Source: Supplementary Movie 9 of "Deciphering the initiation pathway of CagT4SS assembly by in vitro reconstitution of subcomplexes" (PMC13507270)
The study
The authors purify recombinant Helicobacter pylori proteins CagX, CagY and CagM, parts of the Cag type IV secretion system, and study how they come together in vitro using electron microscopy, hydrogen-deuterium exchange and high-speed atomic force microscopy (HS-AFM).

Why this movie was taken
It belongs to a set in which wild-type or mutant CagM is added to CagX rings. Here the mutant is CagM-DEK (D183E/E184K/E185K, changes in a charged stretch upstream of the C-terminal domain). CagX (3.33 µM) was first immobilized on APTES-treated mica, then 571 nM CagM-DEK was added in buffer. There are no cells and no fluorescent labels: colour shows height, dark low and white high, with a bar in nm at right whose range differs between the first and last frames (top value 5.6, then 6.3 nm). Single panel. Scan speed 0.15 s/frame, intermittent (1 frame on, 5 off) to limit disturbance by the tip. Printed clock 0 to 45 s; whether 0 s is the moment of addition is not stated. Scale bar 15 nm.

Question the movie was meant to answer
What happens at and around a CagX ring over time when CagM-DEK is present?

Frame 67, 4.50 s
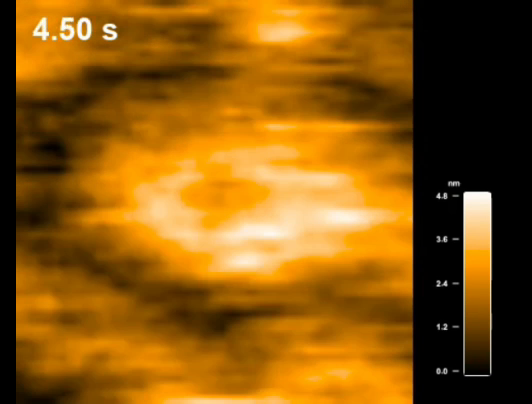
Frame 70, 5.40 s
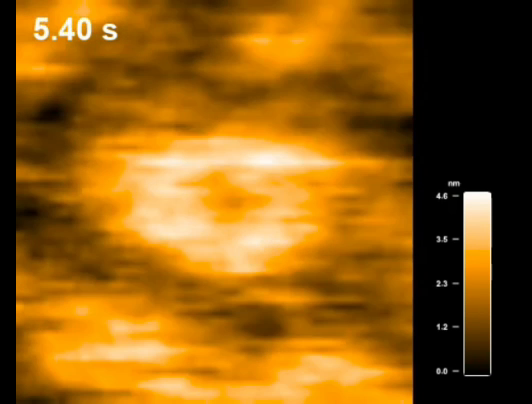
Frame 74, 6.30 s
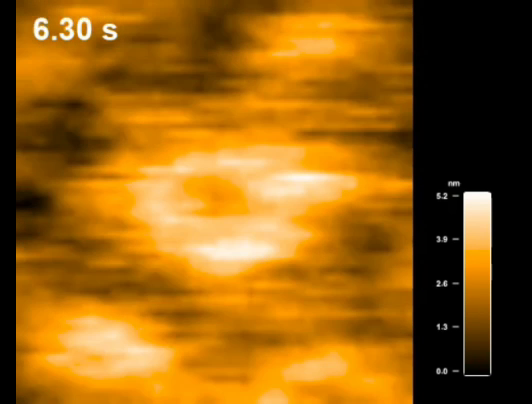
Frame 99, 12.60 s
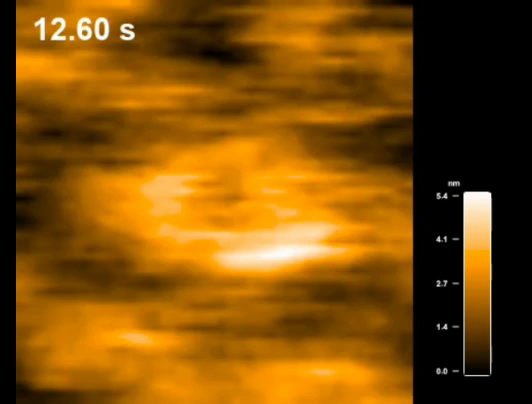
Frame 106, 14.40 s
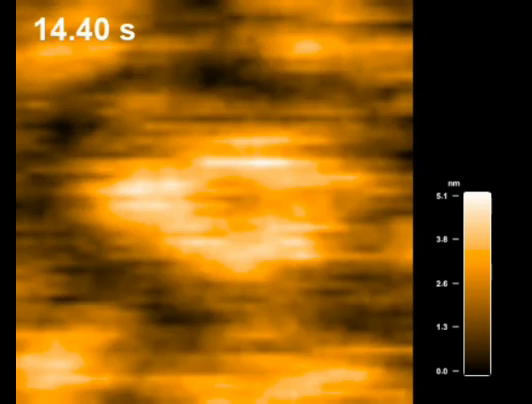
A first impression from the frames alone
Ring order rises, then falls: mass to clean ring to filled, angular body. Seen: the assembly starts as an uneven mass. It resolves a cavity from 4.50 s and gives its clearest, roundest rings around 8-9, 18.90 and 21.60 s. After about 28 s it is mostly closed, split or angular, and it is filled at 44.10 and 45.00 s. Individual closures reverse, but the share of scans with an open cavity appears to drop in the second half, a slow trend the scan-by-scan notes do not isolate. Inference: accumulated tip damage, slow loosening of CagX subunits, or gradual accumulation of CagM-DEK over or in the cavity without outward growth. The last would mean the mutant still binds but in the wrong place. One ring cannot separate these.

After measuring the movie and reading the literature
One protein ring's hole becomes shallower
One bacterial protein ring, imaged with a mutant partner protein, shows an open hole in 26 of 27 scans between 4.5 and 28 seconds but in only 8 of 19 later scans; loosening under repeated probing is the likeliest cause, but the cause was not tested.

CagX rings are the scaffold on which the Cag secretion system is built. Normally CagM forms a second ring outside; the DEK mutant cannot. The first reader saw one CagX ring sharpen, then become filled and angular, and proposed tip damage, loosening, or mutant protein in the hole.

The deciding tests do not exist in the movies opened: CagX alone in the same intermittent mode, other tip forces, washout of the mutant, and more rings. The cause therefore remains inferred. Fig. 3f, which shows this experiment, could not be opened.

The change itself is seen. All 51 scans were converted to nanometres with each scan's own colour bar. An enclosed hole deeper than 0.5 nm is present in 1 of 5 scans before 4.5 s, 26 of 27 from 4.5 to 27.9 s, and 8 of 19 later. Median depth goes 0.30, 0.74-0.80, then 0.42-0.44 nm; circularity falls from 0.72 to 0.63. The late step survives autocorrelated surrogates (p=0.006) and other smoothing. But it is not the slow trend described: over the whole movie rho is -0.19 (p=0.18), holes return as late as 40.5 s, and only the last two scans are truly filled. Floor height does not rise significantly, nor does area.

Comparison is one ring per movie. Loss of the hole repeats in 2 of 3 movies measured. With the other mutant, NTD-EK, the pit falls from 1.06 to 0.36 nm, but later (scan 53) and without loss of roundness. With wild-type CagM it does not fall. With CagX alone, scanned continuously, the closed ring is lost, with a gap from about scan 21-25; the paper shows the same kind of decay for 15 rings and names tip contact (Suppl. Fig. 22).

I therefore favour loosening of a fragile ring under scanning, at about 55%. Three measurements speak against it: CagX alone becomes a C and keeps its mean depth, whereas here mean depth falls; the hole here reopens; and the NTD-EK ring lasted longer in the same mode. Mutant CagM over the cavity is about 15%: it suits the 0.8 nm floor rise in the NTD-EK movie, but there the ring also shrinks, and background sharpness tracks the hole (rho 0.48), so contraction or a changed tip could do the same. Tip change and chance are about 15% each.

What is left as new is small: a depth record for one DEK ring and one NTD-EK ring in intermittent mode, beyond the ring decay already published. No claim is made for CagM mutants in general.

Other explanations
1. Mutant CagM on or in the cavity, about 15%. FOR: mutants still pull down with CagX; the authors report CagM-2 coupling onto the ring and DEK binding on the inner ring of CagX-CagY; in Movie 8 the floor rises 1.62 to 2.46 nm with rim 3.0 to 3.1. AGAINST: in this movie the floor rise is 0.14 nm, p=0.15, and mean height falls (1.63 to 1.50 nm, p=0.03). No washout. In Movie 8 area shrinks (580 to 509 nm2), which fits contraction of the ring as well as filling.
2. Change of tip, about 15%. FOR: it would fill a small hole; in Movie 8 background x-gradient falls (0.25 to 0.23) and tracks pit depth (rho 0.48, p=7e-14), so tip change is a real confound there. AGAINST: in this movie the x-gradient rises slightly (0.14 to 0.15) and does not track the pit (rho 0.02), area does not grow, and the hole reopens; in wild-type Movie 7 the x-gradient also falls, yet the hole deepens.
3. Chance fluctuation of one mobile ring, with scan streaks, about 15%. FOR: n=1; 8/19 late scans open; pit depth is weakly lower in streaky scans (rho -0.30, p=0.03). AGAINST: step survives AR(1) surrogates (p=0.006) and smoothing; ring streakiness has no time trend (rho -0.01).
4. Display scaling or splices: unlikely, given per-scan nm conversion and scan count.

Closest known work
Nearest: PMC13507270 (source, opened; Suppl. Fig. 22). Same: CagX rings on APTES losing order during HS-AFM. Different: continuous mode, no mutant, cavity not measured. What is left as new: cavity depth against scan number for single rings with outer-ring-defective CagM in intermittent mode.
PMC7496922 (opened in part): HS-AFM tip disrupts streptavidin-biotin binding over time; same proposed cause, different system, not a ring.
PMC9418332 (opened in part): perforin-2 rings break and reclose; similar reversible opening, but acid-triggered pore formation.
PMC5684232 (abstract opening only): an added alpha6 subunit disassembles the proteasome alpha7 double ring.
PMC11024343 and PMC7511236 (abstract openings only): cryo-EM of Cag core complexes.

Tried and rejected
A first measuring script gave no output; rerun on downsampled maps. Monotonic trend over the whole movie: rejected (rho -0.19, p=0.18). Display rescaling: rejected. Mass gain: not supported, area and mean height do not rise. Tip blunting: disfavoured in this movie but not excluded in Movie 8. Centroid-fixed depth also falls here (0.82 to 0.26 nm, p=9e-5), but is not relied on: it depends on the outline, and in the wild-type movie it misses the hole. Movie 17 could not be viewed.

